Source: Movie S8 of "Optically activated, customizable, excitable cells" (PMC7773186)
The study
The authors use BacMam viruses to give HEK293 cells a blue-light-activated adenylyl cyclase (bPAC, makes cAMP), a cAMP-gated channel (CNG), the potassium channel Kir2.1, the bacterial voltage-gated sodium channel NavD and the gap junction protein connexin-43. They call these Kuhl-CKNaCx cells and ask whether they can serve to screen calcium and voltage sensors.

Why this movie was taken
It tests the cells with ArcLight, a green, genetically encoded voltage sensor that is dimmer when the membrane is depolarized and brighter when it is hyperpolarized; it is also pH sensitive. The light that excites ArcLight also activates bPAC, so stimulation is continuous. Widefield imaging. Four image panels stand side by side, combined from the same well; the paper does not say how they were chosen. Colour appears to be an intensity scale (dark purple low, yellow-white high), not separate markers. The printed clock runs from 0 to 480 s over 60 frames, about 8 s per frame if evenly spaced. Scale bar 15 µm.

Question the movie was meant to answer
Does ArcLight fluorescence change over time in these cells, and if so, in which cells, when and how?

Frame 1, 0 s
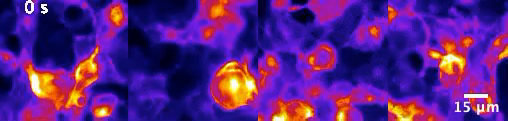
These HEK293 cells have been rebuilt into a light-driven excitable sheet. By design, Kir2.1 leaks potassium out and holds the resting membrane strongly negative, so NavD channels remain available to open. Blue light makes bPAC produce cAMP, cAMP opens CNG channels, and the entering cations depolarize the membrane. If it reaches threshold, NavD should fire a slow, regenerative spike, Kir2.1 should help restore rest, and connexin-43 junctions can pass current between neighbours. ArcLight, whose voltage-sensing domain sits in the membrane, should dim on each depolarization and recover on repolarization. Because the imaging light also drives bPAC, there is no unstimulated baseline, and the experiment asks whether the cells change voltage as cAMP builds.

At 0 s cAMP has probably only begun to rise, but one frame cannot reveal voltage. Brightness here mostly reflects how much ArcLight each cell carries: a few rounded or angular cells are intense, while most of the packed sheet is faint. Some cells show a bright rim, consistent with sensor at the plasma membrane. Others are bright throughout, probably from internally retained sensor plus out-of-focus membrane, which could mute their voltage signal. Only changes within the same cell will be informative, and pH shifts or bleaching could also alter them.

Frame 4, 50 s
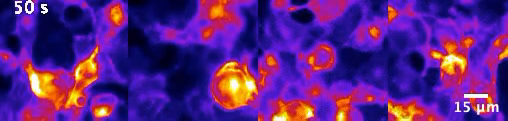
The cells hold a steady ArcLight signal through the first 50 s of blue light, with no sustained voltage change large enough to see. Both the strongly expressing cells and the faint sheet around them keep their brightness and shape, and the cell with a clear membrane rim, where the sensor should report best, neither dims nor brightens beyond flicker. In other HEK293 work, ArcLight loses roughly a third of its fluorescence for a 100 mV depolarization, so a large, lasting depolarization in that cell should have shown.

Probably cAMP is still building or being cleared by phosphodiesterases, and Kir2.1's outward current still offsets what the CNG channels let in. Alternatively, the cells may have depolarized before recording began, if focusing light had already activated bPAC. Spikes that recover between widely spaced frames would be missed, and small shifts could hide in the brightest, near-saturated cells. The steadiness also argues against strong early bleaching or a large pH shift.

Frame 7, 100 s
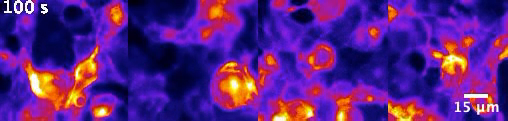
One cell has probably depolarized and stayed depolarized. In the large round cell, ArcLight along the plasma membrane still holds at 65 s, drops abruptly by 80 s, and slips a little further by 100 s. The rim facing away from the folded edge loses about a quarter of its displayed signal and the core less than a tenth, as expected if the core includes internally retained sensor that does not sense surface voltage. The folds stay visible but dim too, so they probably belong to this cell, with dense sensor keeping them bright. A loss across the whole surface within an unchanged outline suits a compact, nearly isopotential cell.

A step fits CNG current finally exceeding Kir2.1's outward current: Kir2.1 passes less current as the membrane depolarizes (PMC4145359), so the cell can flip to a depolarized plateau. NavD may help trigger this, but a brief spike alone would have recovered.

No other cell shows a comparable drop. The ring-shaped cell holds steady, while the branched cell and a small cell near the ring-shaped one fade only slightly, which argues against general bleaching and against a large synchronous switch. Acidification of the round cell remains possible.

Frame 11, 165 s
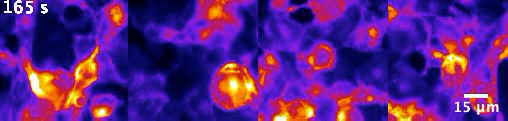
The large round cell is probably regaining some of its membrane potential, slowly and incompletely. After the abrupt dimming before 100 s, its ArcLight rim returns faintly by 115 s and grows somewhat more continuous by 165 s, and the folded crest brightens gradually over the same minute, while the core hardly changes. Recovery in the rim and folds together fits surface sensor responding to partial repolarization, and bleaching could not produce it.

Light is still driving bPAC, so the inward CNG current has perhaps eased through phosphodiesterase activity or calcium feedback, or NavD has inactivated, giving Kir2.1 more influence. A slow return of pH or a small shift of the folds could look similar, since the gain is modest.

The earlier plateau is therefore better read as a drop with slow recovery. The ring-shaped cell stays within flicker and the branched cell drifts down only slightly. In the small cell near the ring-shaped one, an ArcLight-rich body gradually brightens below the main one, too local for a voltage change. This movie still shows no voltage change spreading through connexin-43.

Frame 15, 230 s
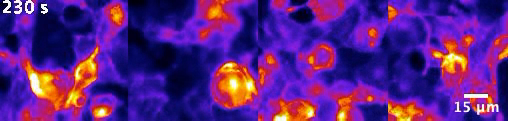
The large round cell probably goes on repolarizing slowly between 165 and 230 s. Its ArcLight rim gains a little more and its folded crest brightens clearly, regaining about the level it had before the drop, while the core stays dim. If the earlier dimming was depolarization, CNG inward current is still easing relative to Kir2.1's outward current more than two minutes after the switch. The crest also shifts slightly and the lower edge draws in, so moving folds probably exaggerate the gain there. The rim, which has regained less than half its loss, is the safer guide.

The ring-shaped cell, the other strongly expressing cells and the faint sheet vary only within flicker. Their stability under continued light argues against substantial bleaching or a spreading pH change, and gives no sign of slow depolarization passing through connexin-43. NavD spikes that start and recover between these widely spaced samples would still escape detection, so a quiet signal does not prove the cells are electrically silent.

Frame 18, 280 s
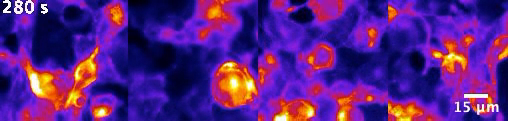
The branched, strongly expressing cell has probably begun to depolarize. Its ArcLight signal, nearly level up to 230 s, falls by about a sixth by 280 s across the whole body, including the bright crest, lower lobe and thin streaks beneath. The body keeps much the same outline, so a signal loss fits better than simple movement. The fall takes some 50 s rather than one sampling step, which suits CNG current gradually gaining on Kir2.1; slow acidification would look alike. The side process hardly changes, perhaps because it holds retained sensor or belongs to another cell.

The large angular cell in another panel fades more weakly across the dimmer part of its body over the same interval. A shared trend in cAMP is possible, but so is focus drift.

The large round cell's recovery ends near 250 s, and its edge then draws inward by under a micrometre while the rim holds most of its regained signal. The ring-shaped cell slips by only a few percent. In its small neighbour the lower ArcLight-rich body lengthens and brightens, probably through movement of retained sensor or a fold.

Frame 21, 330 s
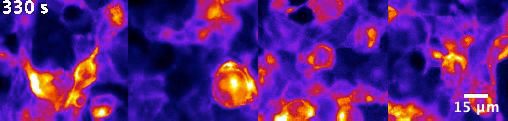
The small cell near the ring-shaped one brightens as a whole from 280 to 330 s. Its two compact ArcLight-rich bodies fill out, the lower one most, and the dim area around them also rises by about a tenth. A gain across the whole cell could mean hyperpolarization, with Kir2.1 gaining influence there, or a rise in pH. But the lower body brightens far more than the rest and changes shape, so movement of retained sensor or a small lift of the cell toward focus probably contributes.

The branched cell keeps fading through its body and crest, more slowly than just before, as progressive depolarization would look. Bleaching is a poor explanation for its size, because most other strongly expressing cells lose much less.

The ring-shaped cell slips down by a few percent, close to flicker. The large round cell keeps most of its partly restored ArcLight rim. Cells near one another are thus moving in opposite directions, which gives no sign of current equalizing through connexin-43.

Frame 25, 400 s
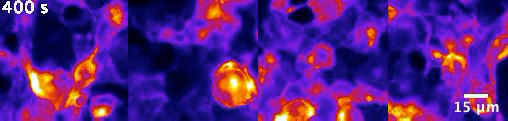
Three cells have probably depolarized within the same sampling interval, more than five minutes after the large round cell dimmed. Between 380 and 400 s the spindle-like angular cell with the tapering process, the ring-shaped cell and its small neighbour each lose about a tenth of their displayed ArcLight signal, across the whole cell and with little change of outline. The two large cells dim at the rim and inside, as expected if the interior signal includes out-of-focus surface membrane. The sudden loss fits CNG inward current overtaking Kir2.1, perhaps with NavD opening; one dim frame cannot distinguish a slow spike from a lasting plateau.

The ring-shaped cell had already slipped slightly over the previous minute, so it was drifting toward the switch. Its neighbour had been slowly brightening until about 350 s.

The bright cell touching the angular one barely changes, nor do the large round cell and most of the sheet, arguing against a lamp flicker, bleaching or field-wide focus shift. Current shared through connexin-43 could link the ring-shaped cell and its neighbour. The angular cell lies in another panel, so a wider wave through the sheet, a common trigger or chance must be considered, and acidification remains possible.

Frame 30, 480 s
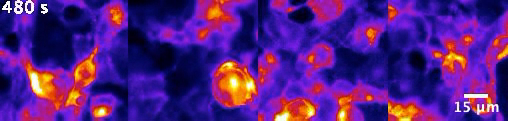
The cells that dimmed together have probably held a depolarized plateau and then begun to repolarize, at different times. The angular cell regains about a quarter of its ArcLight loss between 415 and 450 s. The ring-shaped cell keeps dimming slightly until about 450 s, then brightens modestly at 465 and 480 s, recovering about a fifth of what it lost. A loss lasting close to a minute is too long for a single NavD spike, since related bacterial sodium channels in other cells inactivate within seconds or less. The partial returns resemble the large round cell's and probably reflect CNG current easing enough for Kir2.1 to regain influence.

The small neighbour brightens with the ring-shaped cell after 450 s, in its upper ArcLight-rich body and surroundings, while its lower body stays reduced. Shared repolarization through connexin-43 is possible, but a local focus shift or membrane movement would also affect both.

The large round cell stays level and the branched cell's body stays dim, while its side process fades. The visible responses are steps and slow drifts, with no repeated spiking, although fast spikes could be missed and pH was not measured.

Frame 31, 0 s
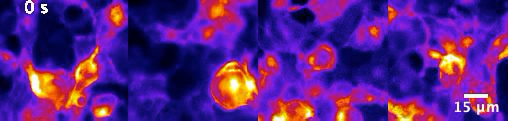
The cells have not snapped back to rest: the clock has returned from 480 s to 0 s, so the recording has restarted, and this jump says nothing about repolarization or recovery from light. It does let us compare the cells before and after eight minutes of bPAC activation.

The branched cell began with much more ArcLight signal through its body and side process: about a third of the displayed signal is gone by 480 s, when the body is also less filled out. Loss in both regions makes slow depolarization possible, yet the altered outline means cell movement or focus drift probably adds to it. The faint membranes beside it are also slightly dimmer at the end, so some bleaching or acidification may contribute.

The large round, ring-shaped and angular cells were each brighter at the start, by about a tenth to a fifth, consistent with incomplete repolarization after their sudden drops. The faint sheet loses less than these cells. The changes are too uneven for uniform bleaching, but a start-to-end comparison cannot test coupling through connexin-43.

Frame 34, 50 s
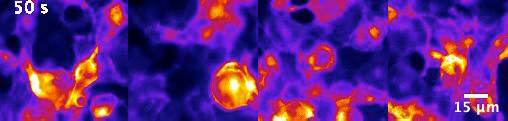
The cells again show no voltage change large enough to see during the first 50 s of blue light. This is the same opening interval replayed after the clock restarted, so it confirms the earlier reading but is not a second response to light. The large round cell and the ring-shaped cell both keep full ArcLight rims, and the faint sheet varies only within flicker. Probably cAMP has not yet opened enough CNG channels to overcome Kir2.1's outward current, although brief NavD spikes could be missed.

The replay does help with timing. The branched cell still has most of its signal in its body and side process at 50 s, so most of its loss by 480 s came later. That makes rapid initial bleaching an unlikely cause, but leaves slow depolarization, acidification, gradual bleaching, and cell movement or focus drift all possible.

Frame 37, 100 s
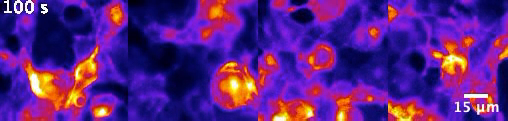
The large round cell has probably depolarized between 65 and 80 s, with a little further loss by 100 s. This is the same event replayed, so it is not a second response and does not show that the switch is repeatable.

The folds along its upper edge and side lose ArcLight signal together with the rim, and the bright core shrinks slightly. A drop confined to this one cell, over its whole surface and with an unchanged outline, suits a compact, nearly isopotential cell whose CNG inward current has overtaken Kir2.1, and makes a local focus shift less likely. Acidification of the whole cell could still dim it.

The ring-shaped cell and faint sheet hold steady. The branched cell and the ring-shaped cell's small neighbour dim slightly over the same half minute, much less than the round cell. They lie in other panels, so this weak coincidence cannot show depolarization spreading through connexin-43, though it could reflect cAMP rising in all of them.

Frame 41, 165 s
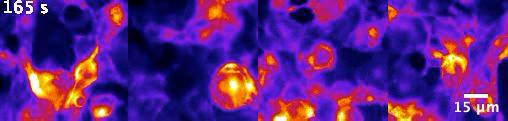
The large round cell is probably repolarizing slowly and only in part. This is the same interval replayed, so it is not a second recovery. After the abrupt dimming, its ArcLight rim is a little more continuous by 115 s and stays so through 165 s, while the folded crest brightens gradually over the same minute. The crest brightening with the rim supports its belonging to this cell and sensing its voltage, although slight fold movement could add to it.

A drop that came mostly within one sampling step of about 15 s and was complete by 100 s, followed by a much slower, partial return, suits a switch to CNG-dominated current, then a gradual easing of that current that lets Kir2.1 regain some influence. Slow pH recovery could look similar, but bleaching could not brighten the cell.

The faint cells beside it and the ring-shaped cell stay within flicker and the branched cell loses a few percent, so the recovery appears confined to this cell.

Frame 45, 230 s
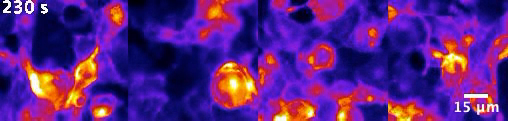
The large round cell probably continues its slow, partial repolarization from 165 to 230 s; this is the same interval replayed, so it adds no new response. Its ArcLight rim rises a little and its folded crest rises clearly, back to about its level before the drop. The upper half of the cell brightens while the lower edge draws in, so part of the crest's gain is probably movement of the folds. The core stays dim, so the cell as a whole remains below its starting signal. A slow rise in pH would look much the same.

The ring-shaped cell holds its full rim and the branched cell is nearly level, so neither shows a slow approach to depolarization yet. A slow rise in CNG current could be hidden while Kir2.1 still clamps the membrane.

In the small cell near the ring-shaped one, the lower ArcLight-rich body becomes slightly more compact, while the upper body and surroundings barely change. That fits movement of retained sensor or a fold better than voltage.

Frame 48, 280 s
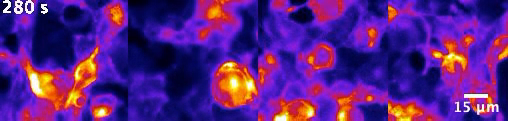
The branched cell probably depolarizes gradually from 230 to 280 s; this is the same interval replayed, so it adds no new response. Its ArcLight signal falls by about a sixth over the whole body, and the brightest part of the crest shrinks along with the lower lobe and the thin streaks below. A loss spread evenly through the body over about 50 s, after a level stretch, fits CNG current gaining on Kir2.1 better than bleaching, which should have been steady from the start. It is slower than the round cell's step, so acidification or focus drift is harder to exclude. The side process and upper knob change little, perhaps because retained sensor masks a drop there or because they belong to other cells.

The large angular cell in another panel fades in its dimmer part over the same interval, by less than a tenth, so the change may not be confined to one cell.

The large round cell stops recovering near 250 s but holds most of its rim as its edge draws in, and the ring-shaped cell slips only slightly. In the small neighbour, the lower ArcLight-rich body lengthens by 280 s, probably through movement of retained sensor or a fold.

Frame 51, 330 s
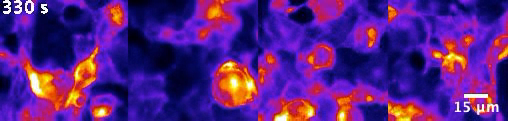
The small cell near the ring-shaped one grows brighter as a whole from 280 to 330 s; this is the same interval replayed, so it adds no new response. Its lower ArcLight-rich body becomes much fuller, and the dim area around both bodies rises by about a tenth. The spread over the whole cell leaves hyperpolarization or a pH rise possible, while the uneven gain and the changing shape of the lower body point to movement of retained sensor or a small focus shift as well.

The branched cell keeps losing ArcLight signal through its body and crest, only more slowly, which continues the pattern of a gradual depolarization.

The ring-shaped cell's rim is still bright but already a few percent below its earlier level. That fits a membrane beginning to sag as CNG current gains on Kir2.1, though bleaching or a slight inward shift of its edge could produce so small a loss. The large round cell keeps most of its partly restored rim and crest.

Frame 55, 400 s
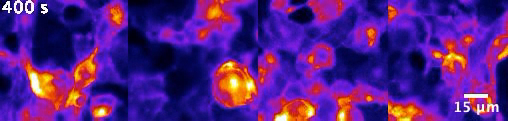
The angular cell with the tapering process, the ring-shaped cell and its small neighbour have probably depolarized together between 380 and 400 s; this is the same event replayed, so it is not a second response. Each loses about a tenth of its displayed ArcLight signal in one sampling step. In the angular cell the bright margin, the body around the dark nucleus and the process all dim at once, and in the ring-shaped cell the rim and interior do, while outlines hardly move. The small neighbour's two ArcLight-rich bodies and dim surroundings fall too.

The ring-shaped cell had sagged by several percent during the preceding minute, which fits Kir2.1 losing ground to CNG inward current until the membrane tips over, perhaps with NavD opening.

The bright cell touching the angular one and the large round cell stay within flicker, so a change in illumination is unlikely and a focus shift would have to hit only these cells. Simultaneous loss makes shared depolarization through connexin-43 plausible for the ring-shaped cell and its neighbour. Reaching the angular cell in another panel would need a path not shown here, and samples about 16 s apart cannot show which cell changed first.

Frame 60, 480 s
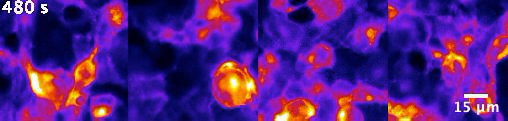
The cells that dimmed together probably stay depolarized for about half a minute to a minute and then partly repolarize; this is the same interval replayed, so it is not a second recovery. The angular cell brightens a little between 415 and 450 s and then stays level. The ring-shaped cell dims slightly further to 450 s and brightens modestly at 465 and 480 s. The CNG current has perhaps eased enough in each for Kir2.1 to regain influence, with the different timing set by each cell's own channels.

The small neighbour again changes with the ring-shaped cell, as it did at the drop. Two coincident changes fit current shared through connexin-43, but also a common mechanical or optical cause. The neighbour's upper body and surroundings brighten while its lower body stays reduced, and voltage alone would not treat them differently, so movement of sensor or a local focus shift probably contributes there.

The large round cell and most of the faint sheet change little. The branched cell's body stays at its reduced level while its side process fades, so no further step spreads through the cells.

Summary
In these HEK293 cells, the imaging light drives bPAC to make cAMP, which opens depolarizing CNG channels against the potassium current of Kir2.1. NavD can add a regenerative spike, and connexin-43 can share current. ArcLight dims when the membrane depolarizes. No cell changed clearly in the first 50 s. Between 65 and 100 s, mostly in the first 15 s, the large round cell dimmed over its whole surface, probably as CNG current overtook Kir2.1. Its rim regained less than half the loss by about 250 s, and its folded crest more. The branched cell, fading slightly before, lost about a sixth of its signal between 230 and 280 s and went on fading. The small neighbour of the ring-shaped cell brightened from about 265 to 350 s. The ring-shaped cell slipped slightly after 250 s. Between 380 and 400 s it, the small neighbour and the angular cell in another panel each lost about a tenth of their displayed signal, then recovered partly at different times. Most of the faint sheet changed little. The second pass was a replay, so each step was recorded only once. Cells in different panels may not be neighbours, so comparing them does not test connexin-43.

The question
Answered for fluorescence, only partly for voltage. ArcLight signal changes in a minority of cells, as steps or slow drifts. The round cell steps down from 65 s. The angular cell, the ring-shaped cell and its neighbour step down together between 380 and 400 s. The branched cell falls gradually, fastest between 230 and 280 s. Depolarization is the best reading for the steps, because each covers a whole cell while adjoining cells hold, and is less secure for the branched cell. pH was not measured, there is no dark baseline, and frames about 16 s apart cannot resolve fast spikes. I saw no repeated oscillation, and the one synchronized event involves three cells.

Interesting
1. Cells in two panels dim in the same sampling interval, 380 to 400 s, while a bright cell touching one of them does not. If the panels come from one recording, this could be a depolarizing wave through part of a coupled sheet. Moderately sure of the shared drop, low confidence in the cause. Test with the uncropped field, faster imaging and carbenoxolone.

2. The round cell drops within two frames but takes minutes to recover in part. This could be a switch between two stable potentials, set by each cell's bPAC, CNG and Kir2.1 levels, since Kir2.1 shuts down at depolarized voltages (PMC4145359). Moderately sure. Test with patch clamp during light, a cAMP sensor and barium block of Kir2.1.

3. The small neighbour brightens for over a minute, then dims with the ring-shaped cell, and the branched cell fades as its outline changes. Slow hyperpolarization or depolarization is possible, but sustained cAMP might also reshape cells or move sensor. Low confidence. Test with confocal stacks, a light-insensitive bPAC mutant, a pH sensor and a voltage-insensitive membrane marker.

